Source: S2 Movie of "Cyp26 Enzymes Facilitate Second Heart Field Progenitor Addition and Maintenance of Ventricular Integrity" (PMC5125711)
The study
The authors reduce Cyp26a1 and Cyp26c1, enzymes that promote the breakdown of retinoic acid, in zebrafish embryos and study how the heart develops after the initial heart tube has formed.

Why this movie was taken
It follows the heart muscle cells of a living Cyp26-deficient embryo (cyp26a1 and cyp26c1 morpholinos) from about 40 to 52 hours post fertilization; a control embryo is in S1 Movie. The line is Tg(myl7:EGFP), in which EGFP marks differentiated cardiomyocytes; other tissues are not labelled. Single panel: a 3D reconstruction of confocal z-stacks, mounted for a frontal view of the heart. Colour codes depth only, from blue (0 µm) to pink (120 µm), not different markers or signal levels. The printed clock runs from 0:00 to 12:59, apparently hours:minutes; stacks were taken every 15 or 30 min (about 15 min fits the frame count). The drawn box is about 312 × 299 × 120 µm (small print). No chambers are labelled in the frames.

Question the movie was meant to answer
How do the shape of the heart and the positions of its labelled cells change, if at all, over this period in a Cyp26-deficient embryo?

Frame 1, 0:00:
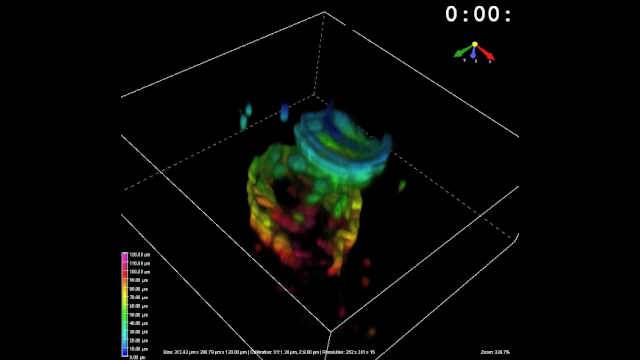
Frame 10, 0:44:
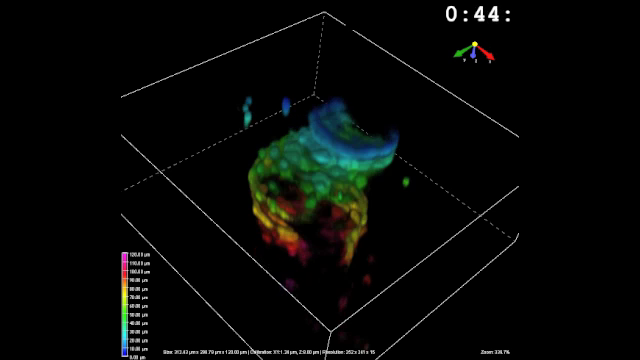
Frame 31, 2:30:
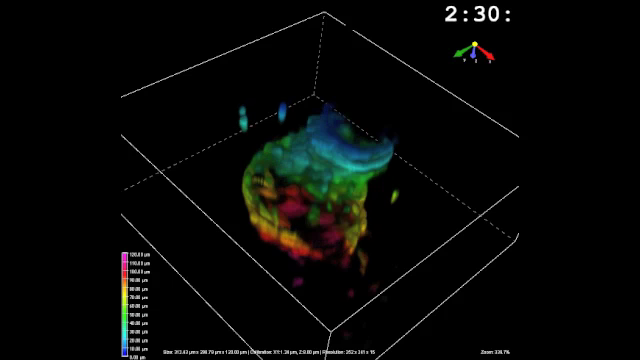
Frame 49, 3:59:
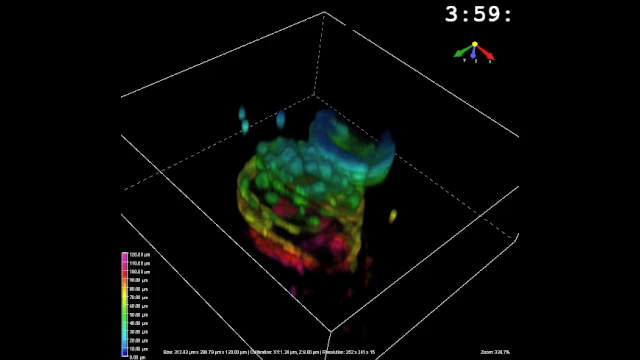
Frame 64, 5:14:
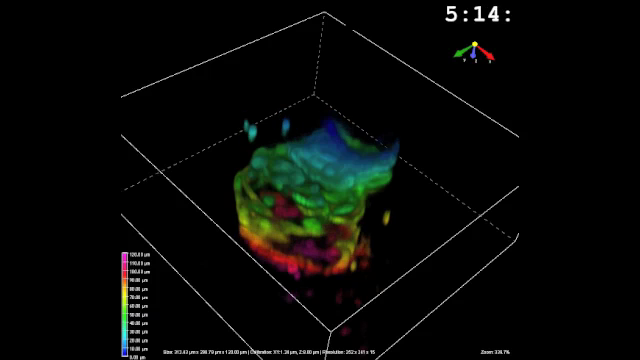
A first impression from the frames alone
A cell-sized body is drawn out on a thread, swings back, and a compact body later stands clear. Seen in frames: a short EGFP-positive tail hangs from the tip from 0:59, becomes a beaded thread with a bead at its end by 1:59, and is an elongated body beside the tip by 2:30. A body lies back against the wall by 3:44 to 3:59, and a compact body stands clear from 4:45. Established knowledge: epithelial extrusion is usually described as a cell being squeezed out over a short period. Inference: if this is one cell, its exit takes hours, is partly reversible and passes through a stretched tether, as if beating pulled on a cell whose junctions fail one at a time. Identity across the 15 min gaps is not proven.

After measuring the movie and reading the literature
Glowing tail at heart edge, exit unproven
In one zebrafish heart with too much retinoic acid signal, a faint tail and a glowing bead hang off the heart's edge for about two to three hours, but a link between bead and wall stands out in only two of seven stacks, the bead is seen apart before it is seen joined, and no cell is seen to leave.

The tests that would show one cell leaving on a thread either came out against it or cannot be run. Identity across 15 min gaps, pulling by the heartbeat and repetition in a second mutant embryo are untestable here. This is one event in one embryo, and no completed exit is seen.

Cyp26-deficient zebrafish hearts are known to shed muscle cells. The first reader proposed that a cell at the sac's deep tip is drawn out on a thread, swings back and later stands clear. The structures exist. A dim tail hangs from the tip from the first stacks, a bead lies below it by 1:44, and the two look joined at times until 3:29. At 3:44 the signal lies against the wall, 10 px away, while the whole heart shifts about 1.5 px. A compact body follows at 4:29-5:45.

I then asked how strongly bead and wall are linked. They are separate in 2 of 2 stacks at 1:29-1:44, before any link. In the next seven stacks the link is 0.03-0.15 of full scale, and only two stacks (2:14 and 2:44) exceed the 0-0.08 given by a separate body in the control. Distant bodies give no link in 30 of 30 stacks, so a real bridge at those two times is possible. Length does not settle it, because another isolated body later measures nearly as long. The compact body is about twice as bright as the bead, clears the wall in only two stacks (4:29-4:45), and is lost against the wall by about 6:59.

The control has no tail-and-bead sequence but does have a separate EGFP body beside its deep tip for over two hours. The paper reports exit as never observed in controls. The control body's origin and cell type are not shown, so it limits specificity without refuting the paper. In the paper's Cyp26-deficient hearts the large sac is AMHC-positive atrium, so this tip is probably not ventricle (inference).

The paper reports extrusion from this movie, with another cell in Fig 3B. S3E already pictures a beaded EGFP strand at the edge of an RA-treated heart. Lingering after detachment is known in snai1b mutants, and return to the wall when contraction stops in klf2 mutants. What would be new is a tether and a return in a beating heart; I give that 0.08. Gated imaging every 1-2 min with mosaic membrane label would decide.

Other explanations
1. One cardiomyocyte leaving slowly on a tether and partly returning (about 15%). For: signal stays at one site, 2 clear links, and reversible, contraction-dependent extrusion is known in klf2 mutants. Against: separate before joined, 5 of 7 links weak, 10 px jump in one interval, brightness doubling, no exit.
2. Beat motion or slice interpolation making beads of a wall edge (about 15%). For: no gating in the Methods, displayed slice step 8 µm, other bodies also stretched. Against: persistence over about 8 stacks.
3. Debris or a non-muscle fluorescent cell passing behind the tip (about 10%). For: nearby debris and a separate body in the control. Against: it stays with the tip.
Chamber: in the paper's Cyp26-deficient hearts the large round sac is AMHC-positive atrium and the ventricle is the small upper part. The deep sac here is therefore probably atrium, by inference; the movie has no chamber marker. If so, this is not the ventricular extrusion the paper describes.

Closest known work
PMC5125711 (source, passages and figures opened): extrusion in this movie and a beaded EGFP strand in S3E. It gives no tether, duration or reversal in what I read.
PMC6329608 (klf2, passages opened): nearest for reversal. Extrusion needs contraction and an extruding cell returns to the wall under BDM. Differs: 96-102 hpf, klf2 mutant, contraction stopped by drug.
PMC8216718 (snai1b, passages opened): nearest for timing. Time-lapse at 52-70 hpf shows cells detaching and staying in the pericardial cavity for hours. No thread in the passages read.
PMC11234374 (llgl1, passages opened): apical extrusion, a few also in wild type.
PMC6858381 (gated day-long imaging, passages opened): a method that could test this.
One search for tethered extrusion found nothing relevant.
Left as new, if real: a tethered stage that reverses without stopping the heart.

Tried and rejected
Tests the claim needs: same object across stacks (cannot be run at 15 min intervals with one label); physical link (run, a check, mostly against); completed exit (run, a check, against); beat-driven pulling (cannot be run, no gated or arrested movie); repeat in a second Cyp26-deficient embryo (cannot be run); absence of such bodies in control (run, checks, against).
Rejected: repeated stacks; whole-heart drift as the cause of the swing, though local beat motion is not excluded.
Not decisive: depth colour and object length.
Withdrawn from my first version: that the neck is clearly above background in most stacks, and that the object's length exceeds nearly all other bodies.
A first bar-calibration script failed after a partial printout and was redone.

